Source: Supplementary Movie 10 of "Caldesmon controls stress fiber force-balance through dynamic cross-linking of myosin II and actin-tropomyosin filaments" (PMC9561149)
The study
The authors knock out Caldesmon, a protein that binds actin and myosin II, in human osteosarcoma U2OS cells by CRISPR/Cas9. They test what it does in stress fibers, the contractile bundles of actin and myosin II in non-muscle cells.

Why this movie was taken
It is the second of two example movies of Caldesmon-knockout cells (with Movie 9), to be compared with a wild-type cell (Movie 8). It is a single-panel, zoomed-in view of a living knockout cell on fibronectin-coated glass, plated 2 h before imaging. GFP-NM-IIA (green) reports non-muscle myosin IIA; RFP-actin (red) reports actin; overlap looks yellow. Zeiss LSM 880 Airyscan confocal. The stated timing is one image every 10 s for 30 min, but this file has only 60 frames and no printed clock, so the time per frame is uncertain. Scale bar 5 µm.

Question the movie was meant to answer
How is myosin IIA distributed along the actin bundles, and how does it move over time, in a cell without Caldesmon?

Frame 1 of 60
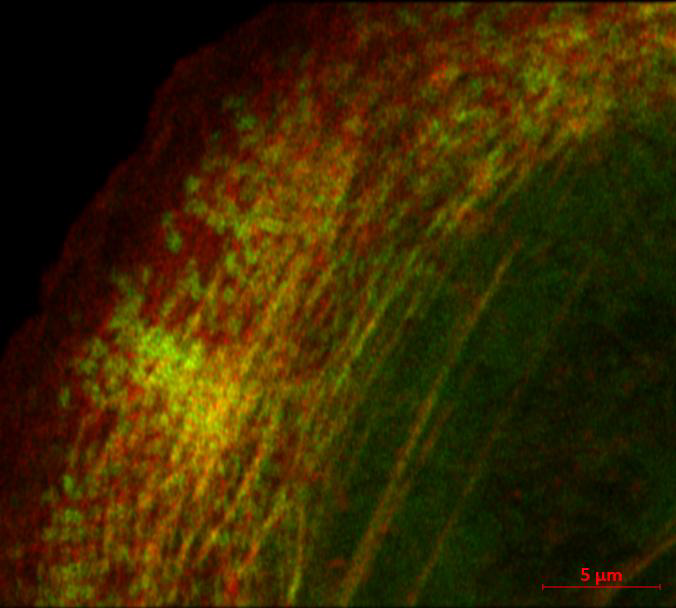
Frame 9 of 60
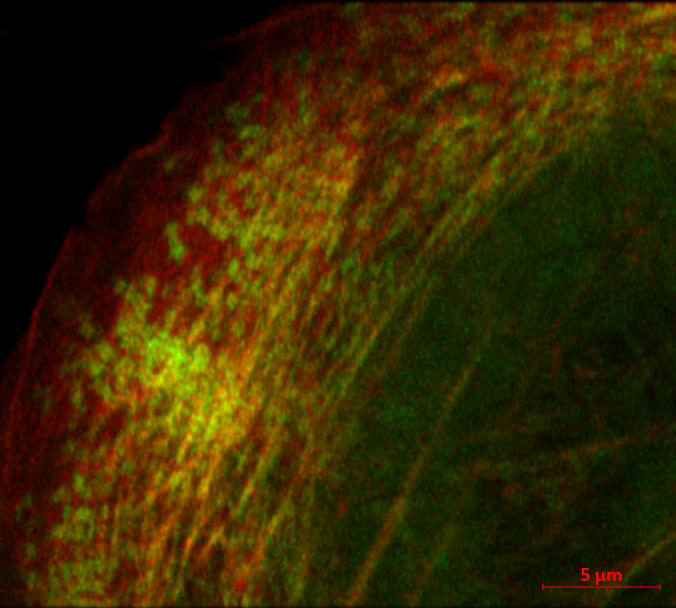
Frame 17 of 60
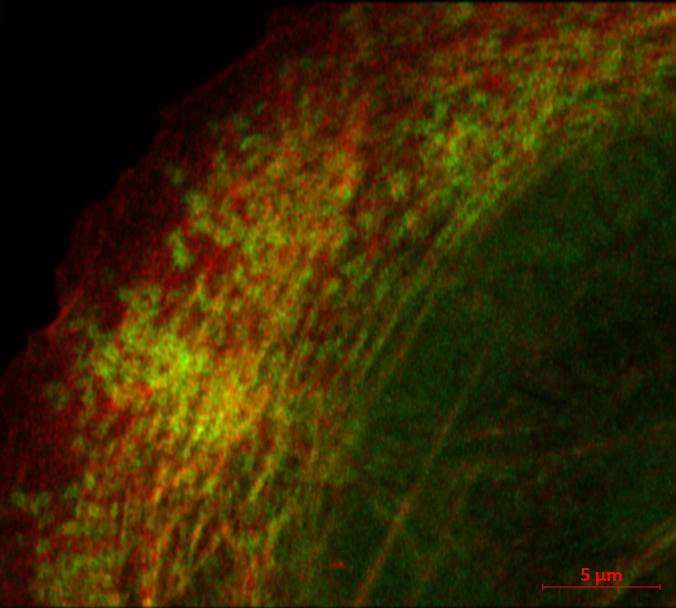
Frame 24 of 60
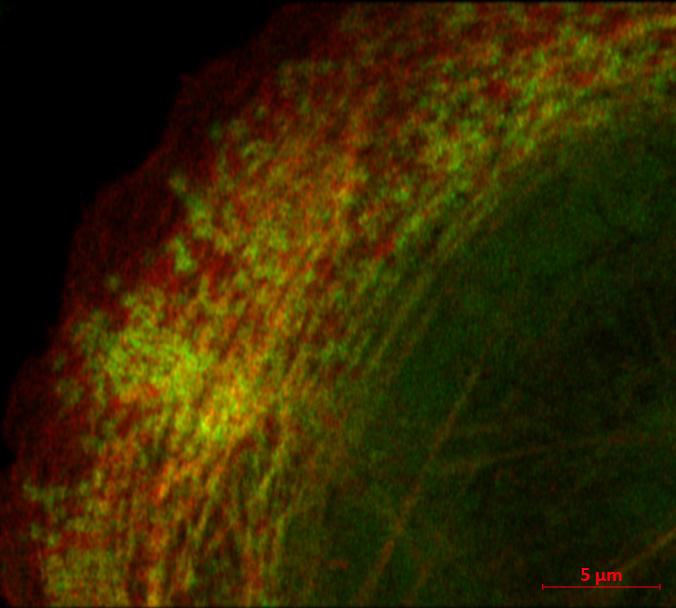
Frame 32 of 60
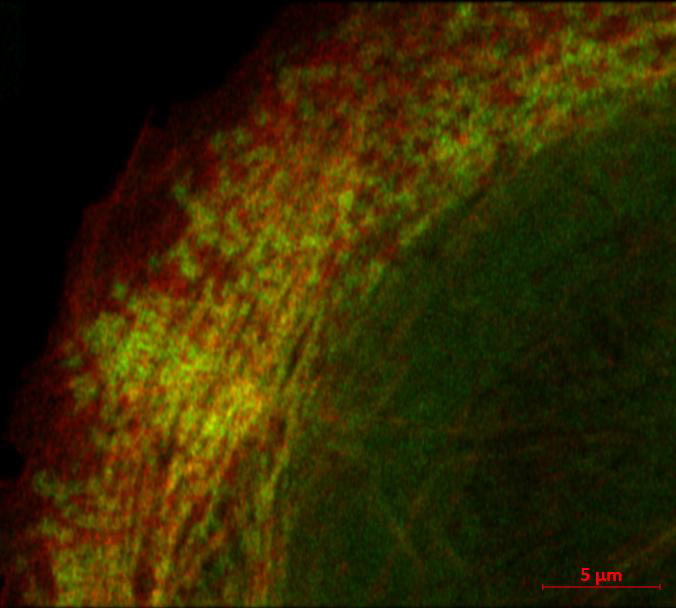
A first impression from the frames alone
A nearly stationary myosin IIA patch that clusters pass through, dimming and then brightening. Seen: tracked clusters enter from the front and move 2.5–3 µm inward, while the patch's bright zone shifts by less than a micrometre. The patch becomes mesh-like and dimmer until about frame 37, then regains a compact bright core by frames 56–60. Known: lamellar arcs normally carry their myosin inward, so a bright zone would be expected to travel with its material. Inference: the patch is a standing zone where arrival and assembly are balanced by loss or export into the bundles. The dim-then-bright change could be one turn of a slow contractile cycle. Without more wild-type and knockout cells, a link to Caldesmon loss is only a guess.

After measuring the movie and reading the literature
Myosin flows through a slowly shifting bright zone
In one patch of one Caldesmon-knockout cell, myosin drifts inward two to three micrometres while the bright zone shifts less than one micrometre, and much of the zone's later brightening comes from sudden jumps that look like changes of microscope focus.

Behind the front of this Caldesmon-knockout cell lies a dense patch of myosin IIA. The first reader said clusters pass through it while the bright zone hardly moves, and that it dims and then brightens. The first part holds for this one patch; the second is largely confounded.

Counts first. The zone lags its material in 1 of 4 bright regions tested. The upper band of the same cell and both clumps of the other knockout cell, Movie 9, move with their material. Wild-type Movie 8 shows no such patch, though its tracking is poorer. Repetition is 0 of 2 movies, so no Caldesmon link can be drawn.

Speckle tracking carries the bright myosin of frame 1 inward by 2.46 µm. The myosin of the bright core at frame 58 came from 2.94 µm further out, where it was less than half as bright. The smoothed patch shifts only 0.85-0.9 µm. It is not one fixed core: the old maximum drifts inward and fades, an inner lobe leads for a time, and newly arrived myosin then takes over near the first position.

The flow converges on the patch in all three thirds of the movie. If the first image is carried by the measured flow with nothing lost, its peak travels 2.3 µm and nearly doubles, to 279; the real peak does neither. Signal therefore has to leave. All 3 patch boxes need a net loss of 0.7-1.3% per frame, but the lower-left lamella needs some too, and loss does not match inflow third by third. Whether the signal leaves by filament disassembly, export into bundles, movement out of plane or defocus is untested.

The brightness cycle is mostly unsafe. Four large one-frame steps run through the whole outer lamella while the thick interior stays flat or goes the other way, as focus jumps would do. After correction, the peak recovers 8-9 points instead of 16, while the outer sub-patch keeps about 12. The interior also dims and partly recovers. What remains goes with faster flow as the edge withdraws. A single dip cannot support a contractile cycle.

The paper reports clumps and lateral sliding. Its kymographs appear to follow the flow, and its FRAP shows partial myosin exchange. It does not compare patch position with flow. Arc flow and fusion in U2OS cells are known, and density set by deformation and turnover is standard in models. The premise that a bright zone must travel with its material is too strong. What is left is one local example of a known kind.

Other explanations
1. Focus jumps make much of the dim-then-bright change. For: shared one-frame steps (frame-to-frame r 0.85-0.90 between patch, upper and lower-left boxes), interior flat or opposite. Against as full cause: 8-9 points of peak recovery and about 12 of the outer sub-patch survive correction; the top-right box does not follow the steps well; no z-data, so focus is inferred. Likelihood as a major part: 0.85. It cannot explain tracked displacement.

2. One turn of a slow contractile cycle. For: one raw dip and recovery. Against: n = 1 dip, steps inside it, flow speeds up rather than cycles. 0.05.

3. Co-moving clump. For: maximum goes with old material to about frame 31 (12 px against 20 px of material); both Movie 9 clumps and the upper band of this cell. Against: frame-58 maximum is in material that began 2.9 µm out, and the no-loss simulation ends 1.9 µm from it. 0.08 for the whole movie.

4. Thickness or out-of-plane movement, rather than loss. For: convergent flow could thicken the lamella; red is also bright there. Against: none decisive; green/red in the patch rises 0.82 to 0.94, but red bleaches. 0.4 as a substantial contributor.

5. Caldesmon-specific effect. 1 of 2 knockout cells, 0 of 1 wild type. 0.05.

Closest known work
Nearest opened: PMC9561149 (source): same cells, myosin clumps in flowing arcs. What is left as new is only the comparison of clump position with material flow in one patch.

PMC3978067 (opened, passages): U2OS; myosin light-chain puncta appear near the lamellipodium-lamella boundary, flow rearward, coalesce into arcs. Same inward flow and coalescence; no standing patch in the passages read.

PMC4714978 (opened, passages): U2OS arcs fuse in centripetal flow with coalescing myosin foci. Same direction of flow and fusion; no bright-zone analysis in the passages read.

PMC11335285 (opened, passages): LUZP1, myosin stack assembly and arc flow in U2OS; related only.

PMC5757993 (opened, passages): model in which filament density is set by deformation and turnover; the general principle, not this structure.

PMC3281045 (search abstract only): growth-cone actin as a steady-state treadmill.

From memory, untested: speckle-microscopy convergence zones and myosin filament expansion work; searches did not return them.

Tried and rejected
- Stage drift: rejected; displacements differ across the field (3.98 µm lower left, 2.35 µm upper, different directions).
- Repeated or spliced frames: none seen, frame differences 4.5-5.1; saturation negligible.
- Bleaching alone: green total falls 4-5%, patch red about 13-15% without the green's recovery.
- Smooth whole-lamella change: rest of lamella against peak r = -0.39, but one-frame steps are shared.
- Interior dims and recovers too (for example 37.6, 29.5, 32.7; r 0.40-0.70 with peak over time, near 0 for changes), so part of the slow dip may not be local to the patch. Peak/interior ratio goes 4.5, 4.9, 4.3, 4.9: this reduces but does not remove the dip.
- Step removal may overcorrect if focus drifts slowly between jumps; two corrections given.
- No-loss simulation: control for budget and for whether flow alone could hold the zone; it could not.
- Pattern-shift control, Movie 9: 19, 37, 51 px at lags 30, 60, 90 matches material. Upper band of the main movie: (dx10, dy20) at lag 30 against material about (13,22), co-moving.
- Not used: Movie 9 shifts at the 70 px search limit; Movie 8 shifts and long-lag sub-patch and upper-band shifts, unstable.
- Time base: 10 s or 30 s per frame not settled.

